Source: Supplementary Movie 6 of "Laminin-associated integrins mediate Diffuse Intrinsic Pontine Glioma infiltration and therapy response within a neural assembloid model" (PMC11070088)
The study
DIPG is a paediatric brainstem tumour that spreads through the brain. The authors grow patient-derived tumour cells as spheroids, place them on extracellular matrix proteins or fuse them to human neural organoids, and test what integrins, the receptors that bind cells to matrix, do in adhesion, migration and response to therapy.

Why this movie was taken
It is one of a set of four comparing a non-target scrambled shRNA control with knockdown of integrin α6, β1 or αV. Here a spheroid of SU-DIPG-XIII-FL cells (from a frontal lobe metastasis) carrying shRNA against integrin α6 (ITGα6) sits on tissue culture plastic coated with both laminin and fibronectin. Single panel, brightfield time-lapse in greyscale, with no fluorescent marker; 20X objective in a live-cell incubator. The methods give one image every 10 or 20 min for 24 h; the 145 frames fit 10 min. No clock is printed. Scale bar 200 µm.

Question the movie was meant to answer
How do the spheroid and its cells behave on the coated surface over time when integrin α6 is knocked down?

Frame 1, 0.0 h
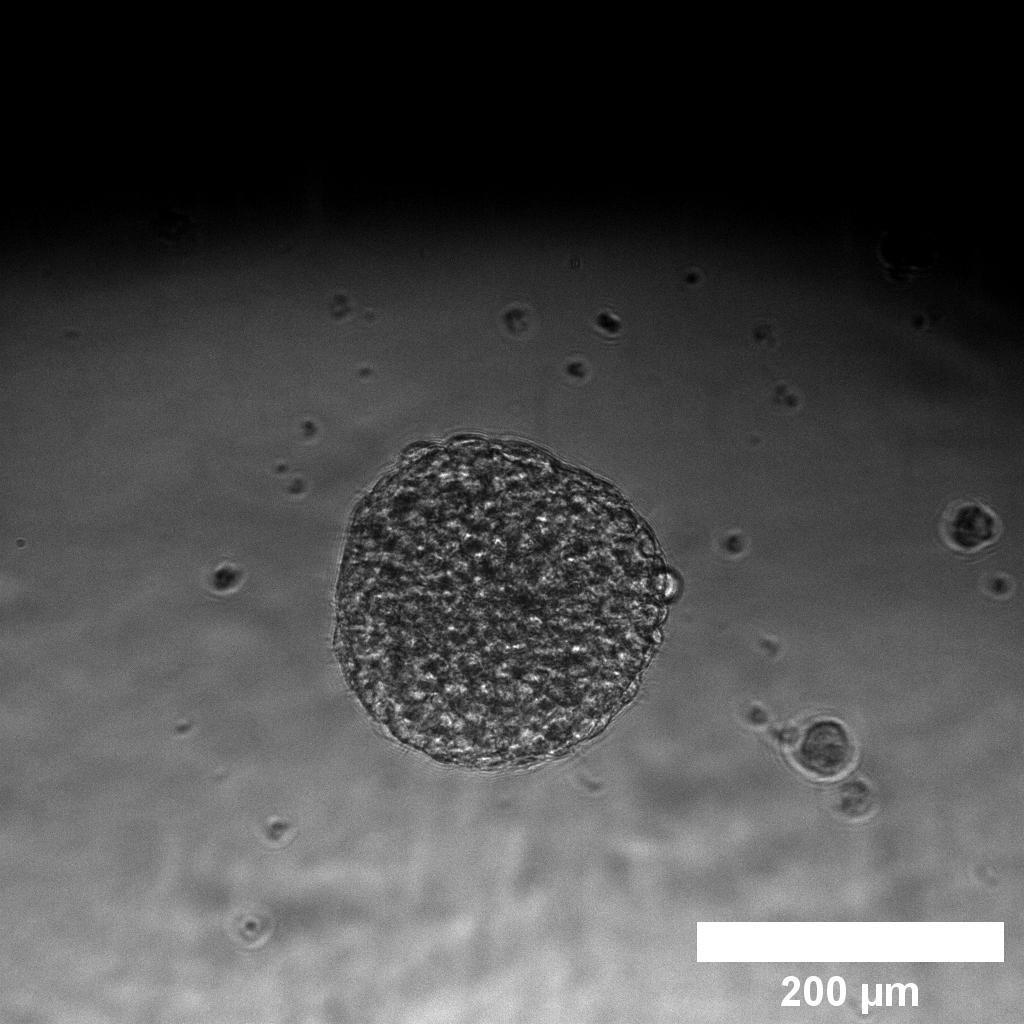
The DIPG cells are packed into a compact spheroid about 215-220 µm across, held together by cell-cell contacts and probably some matrix of their own. It rests on laminin and fibronectin. Normally, glioma cells at the base of such a spheroid engage the coating through integrins, αβ heterodimers that cluster, recruit talin and link matrix to actin. The grip lets cells extend protrusions, pull, and crawl outward, so spreading depends on matrix traction overcoming cohesion within the aggregate.

Integrin α6 pairs with β1 or β4 to make laminin receptors. Its knockdown should weaken one route to laminin, but α3β1 or α7β1 could still bind laminin, and α5β1 or αV integrins could bind fibronectin, if these cells express them. The movie therefore asks whether the remaining receptors suffice for attachment and invasion; brightfield cannot show how complete the knockdown is.

At this moment the cells have not begun to leave. The spheroid's margin is tightly contoured, with flattened cells along much of it. A few short, faint hair-like projections already stand out on its lower flanks, but no broad or tapering process reaches onto the matrix; a single rounded cell or bleb bulges from one side. The rounded bodies scattered nearby, probably loose cells and debris, show no spreading either. Whether the spheroid is already anchored cannot be judged from one frame.

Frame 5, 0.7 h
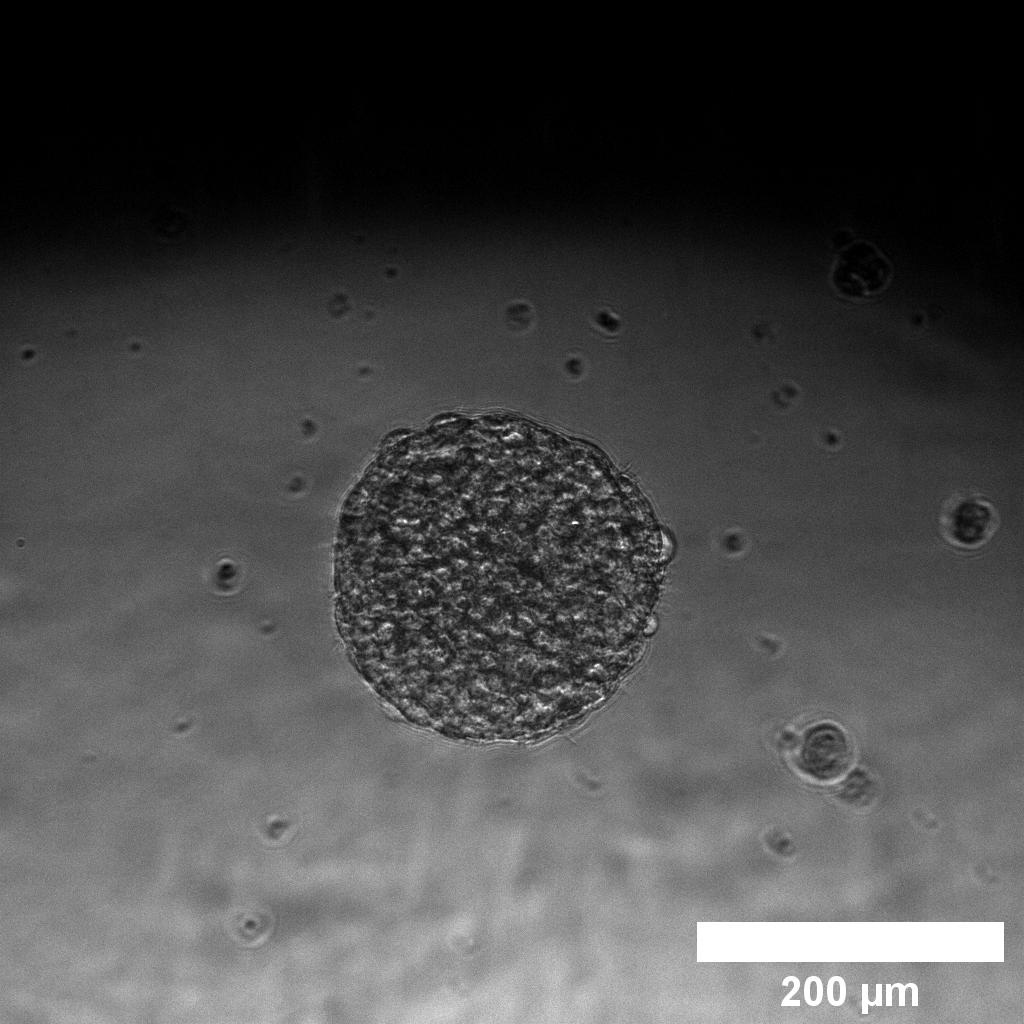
The spheroid is not yet firmly anchored. Over 40 min it shifts about 15-17 µm as a unit and turns slightly, with the rounded bulge and the bumps along its margin carried around together, while several small bodies nearby stay put. That rules out simple stage drift. It could be sliding passively on a weak grip, or its basal cells could be pulling unevenly through small, short-lived adhesions; brightfield cannot separate these.

The hair-thin processes at the margin become longer and clearer in places, probably actin-based filopodia sampling the coating, although some could be retraction fibres left as the spheroid moves, and focus affects how many show. A second small rounded bulge also becomes distinct along the same side. No cell has flattened outward or left.

The flatter side has rounded out and the diameter is nearly unchanged, so cohesion still dominates over traction. In the study's scrambled-shRNA movie, cells already reach onto the same coating with broad, tapering processes at this stage, so the lack of spreading is not simply how this line starts out. That control spheroid was already gripping at its first frame, however, so the two may not have been equally settled when imaging began.

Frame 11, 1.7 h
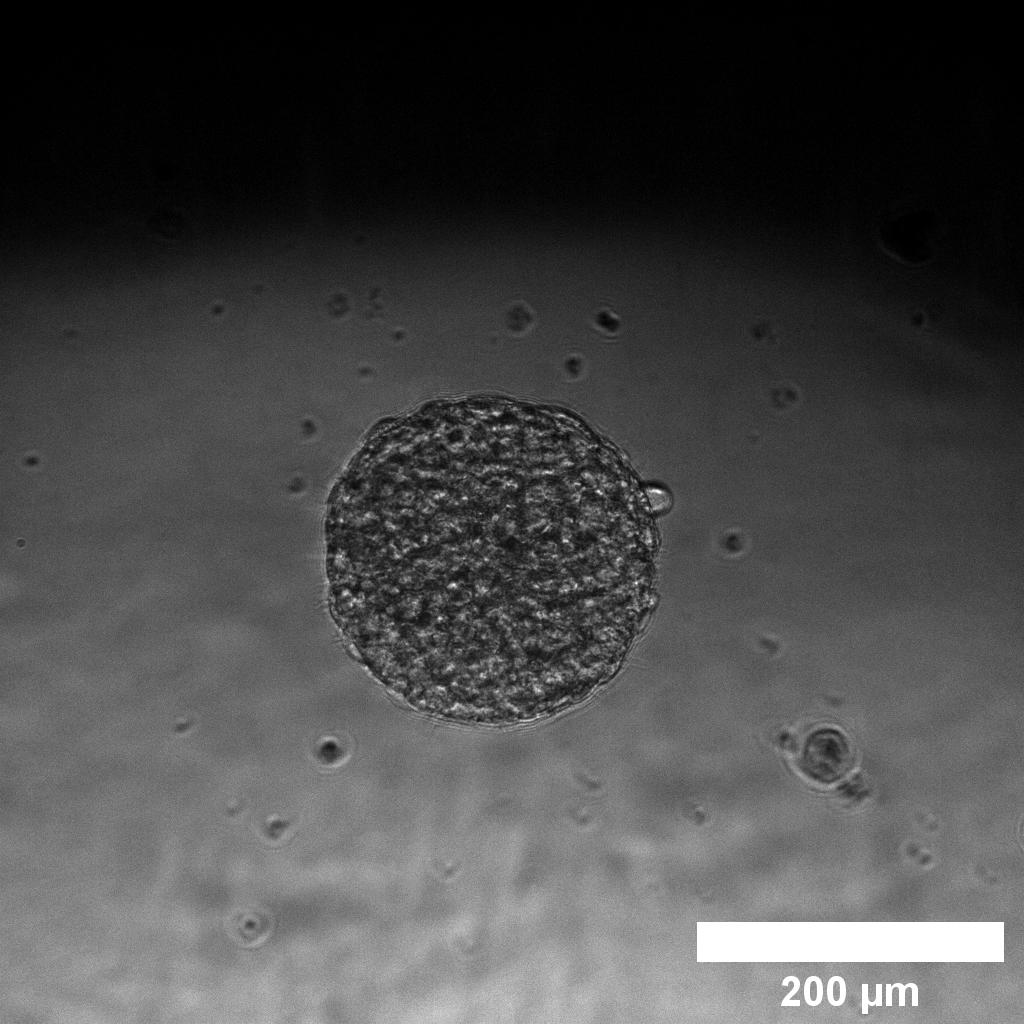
The spheroid is still mobile and cohesive: its cells have not yet turned contact with the coating into spreading. It creeps roughly 11 µm further in an hour, slower than before, while its diameter stays near 215 µm. The slowing could reflect growing basal adhesion, but the frames cannot show those contacts. Weaker fluid movement is no simple alternative, because a loose body beside the spheroid is carried more than 100 µm in the same hour and a free cell leaves the field. That contrast instead suggests medium flow may still nudge a poorly held spheroid.

Margin cells keep fine, hair-like processes, consistent with filopodial probing, but no broad lamella or outward row of cells follows.

The cell-sized bulge shifts along the margin relative to the second bump and now stands out on a narrower base. It may be a loosely held cell being squeezed out, or a large bleb; rolling of the spheroid could contribute. It stays rounded, so this is not matrix-driven invasion.

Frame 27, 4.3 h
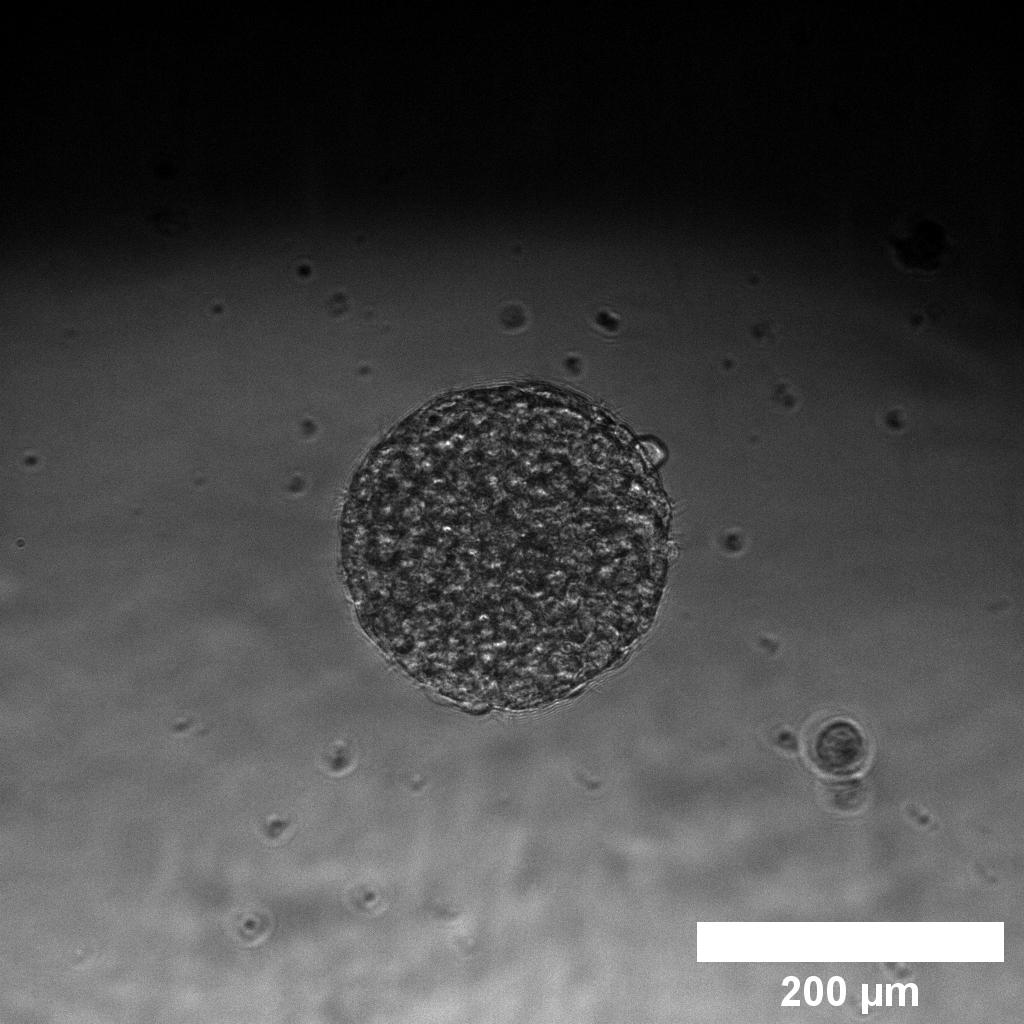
More than four hours in, the spheroid has still not gained a grip firm enough to stop it moving. It wanders back and forth by several micrometres, then in the last half hour shifts about 12 µm and turns roughly 5-7° while neighbouring bodies stay put. The marginal bulges move round together, so most of this turn is whole-body rotation. A weak or patchy attachment fits, with medium flow, uneven cell pulling or release of a few contacts as possible triggers.

The margin cells carry more evident hair-like processes from about 3 h, consistent with continued filopodial probing, though focus affects how many show. No lamella or migrating cell follows, and the diameter stays near 215 µm, so cohesion still holds.

The large bulge nearly pinches off at 2.5 h but is retained and later sits more broadly against the margin. This weakens the earlier idea of a cell being squeezed out, although tilting could alter its apparent base.

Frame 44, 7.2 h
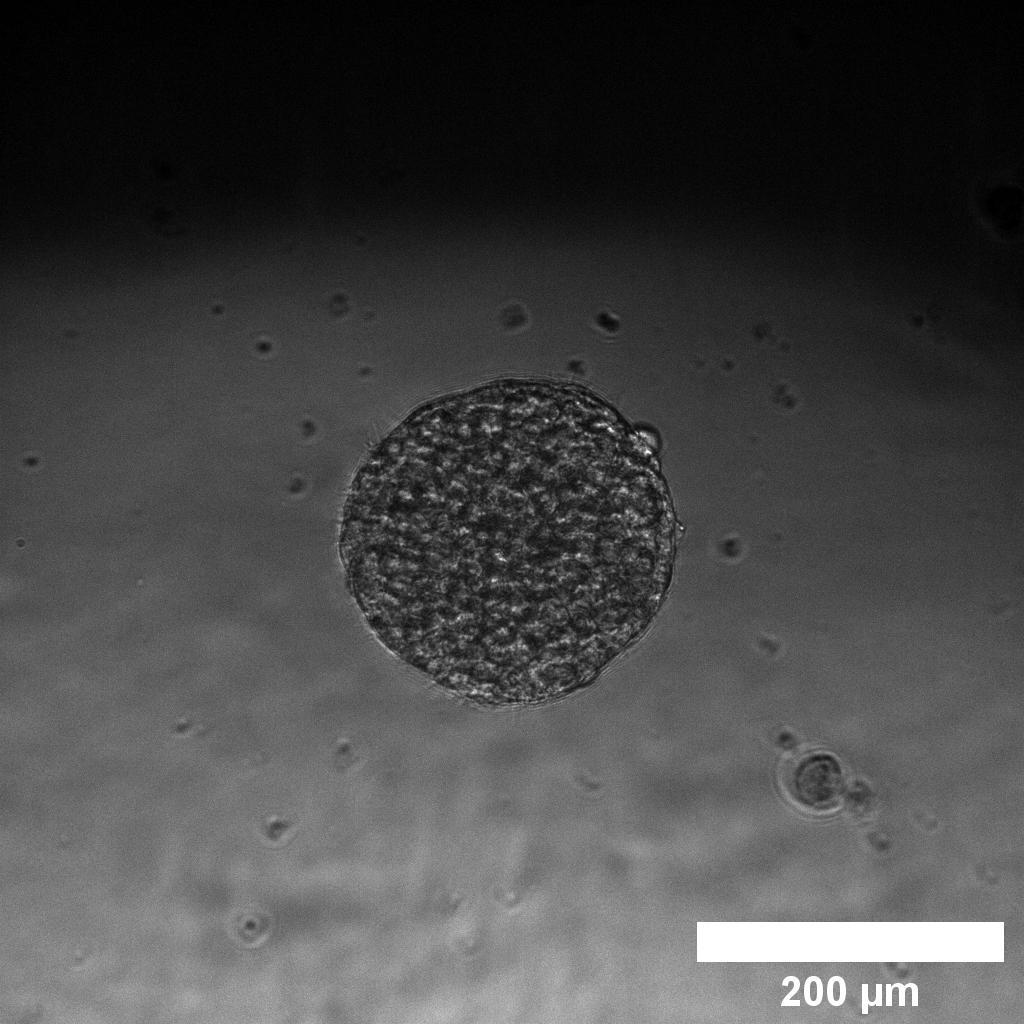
At seven hours the DIPG spheroid still behaves as a loosely held ball, not a spreading colony. It drifts about 20-25 µm toward a stationary body beside it, slowing until 5.7 h, then moves back nearly 20 µm within half an hour. It creeps on to finish within a few micrometres of where it began. Neighbouring bodies stay fixed, so the spheroid itself moves. The slowing and quick return could mean that a few basal tethers stretched and recoiled, but shifting currents could do the same, as some loose bodies still travel; uneven cell pulling is also possible.

The margin cells keep their hair-like processes, but none matures into a lamella or leads a cell outward. With the diameter still about 215-220 µm, there is no net spreading. The large bulge stays attached and rounded, while smaller marginal bumps come and go, perhaps through blebbing or changes in tilt. Nearby rounded cells do not spread either.

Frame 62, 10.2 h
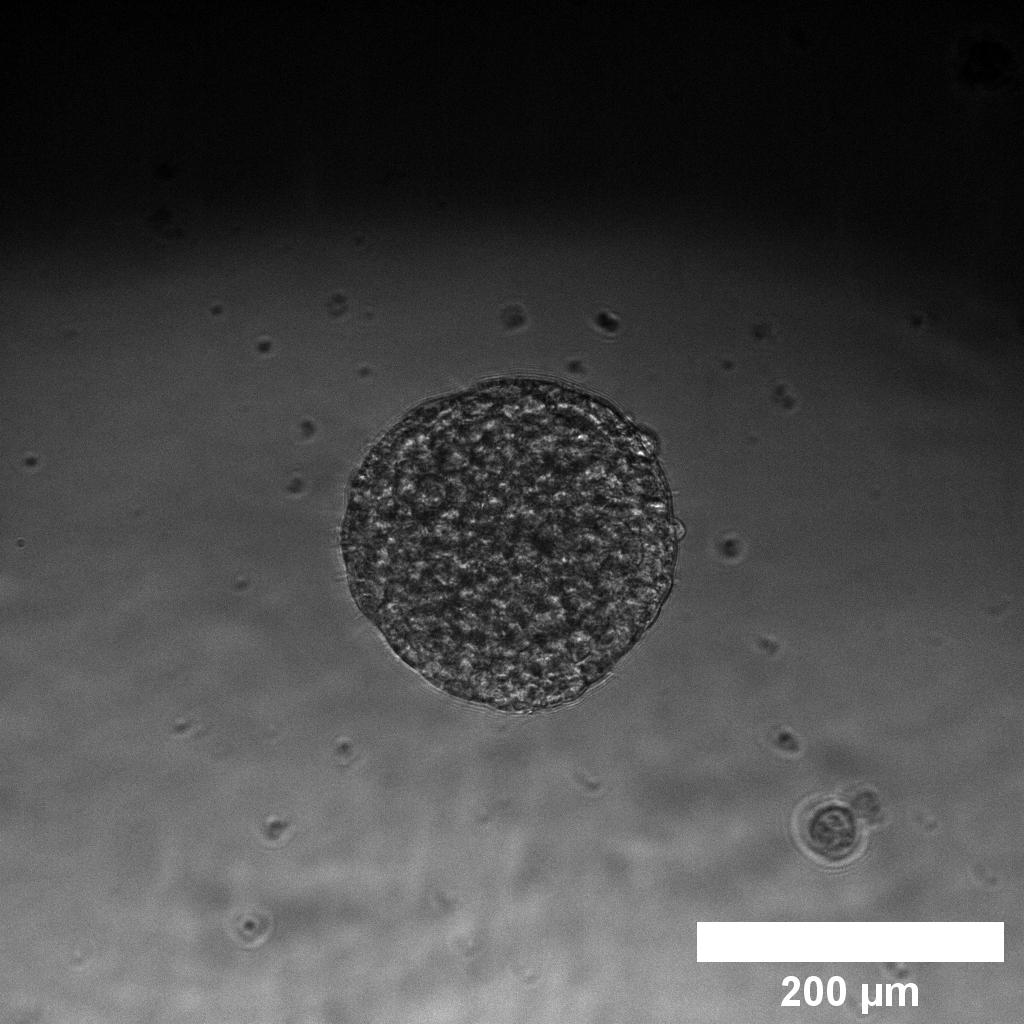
At ten hours the spheroid appears held in place but still free to rock, a sign of patchy attachment rather than spreading. It drifts about 10-12 µm toward the stationary body beside it by 8.2 h while turning roughly 12°. Over the next two hours it drifts and turns back, ending within a few micrometres and degrees of where it started. The two marginal bulges return to nearly the same bearings. Such reversibility supports the earlier suggestion of a few elastic basal tethers, although shifting currents could also rock it.

A free, rounded cell swings about 45 µm around its smaller companion between 7.8 and 8.2 h, while the companion itself shifts only about 10 µm. The two stay in contact, so the companion acts as a pivot and the cell is held by it rather than by any grip of its own on the coating. The spheroid makes no comparable jump, though its greater mass could also explain that.

Fine processes persist on opposite sides of the margin, but no lamella forms and the diameter stays near 218 µm. The large bulge stands out at 8.2 h and lies low by 10.2 h, perhaps through tilting or partial retraction. Whatever contact remains after α6 knockdown has not yet produced outward migration.

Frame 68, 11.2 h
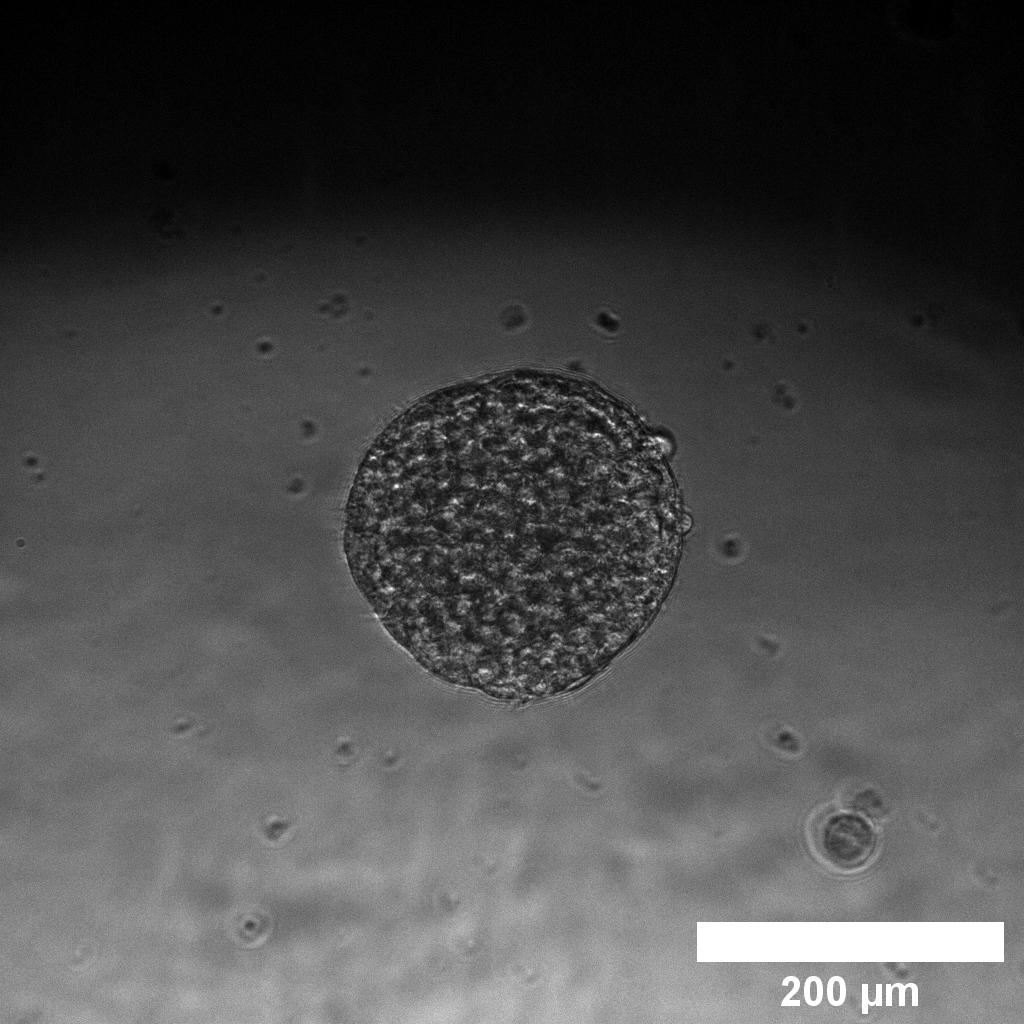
The spheroid stays cohesive and only rocks in place, so its cells still show no productive grip on the coating. It shifts about 5 µm by 10.5 h, returns by 10.8 h, then shifts the same way again, ending 6 µm from its start with almost no net turn. That is gentler than before, but too brief to show that adhesion has strengthened.

The large bulge re-emerges within 10 minutes and stays rounded on a narrow base. The second bump keeps its bearing, so in-plane rotation does not explain this. A refilling bleb, or a loosely held cell pushed out by contraction beneath it, would fit, though tilting remains possible.

Nearby, the free rounded cell swings back and forth by about 10 µm while its smaller companion barely moves, as if the companion were its anchor; currents are the likely driver. It does not flatten.

Hair-like processes persist and small tufts appear in places, but none becomes a lamella, and the diameter stays near 218 µm.

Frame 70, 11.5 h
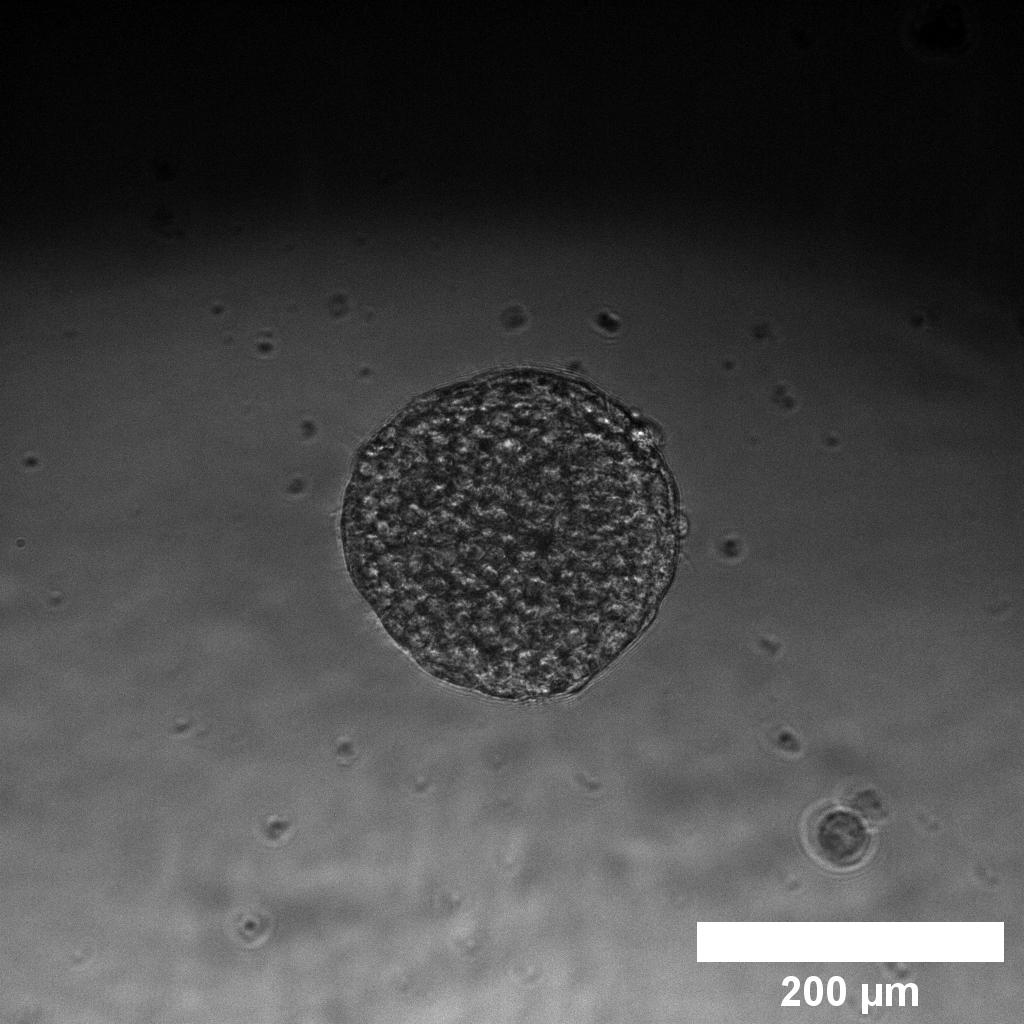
The spheroid keeps rocking on a weak hold without converting contact into spreading. It moves only about 2-3 µm overall, and its diameter stays near 220 µm, so cohesion still dominates over any pull on the matrix.

The large bulge still stands out at 11.3 h, then sinks against the margin within the next 10 minutes. The smaller bump becomes less prominent too, and the spheroid's fine relief changes. That pairing makes a slight out-of-plane roll, carrying both bumps away from the visible rim, more likely than my earlier suggestion of a refilling bleb or a cell pushed out. The bumps do not turn together around the margin, so in-plane rotation does not explain it; local bleb retraction could still contribute.

Hair-like processes remain on the side opposite the bulges, but the tuft lower on that flank is no longer distinct, and none widens into a lamella. The free rounded cell swings about 4-5 µm beside its nearly stationary companion and stays round.

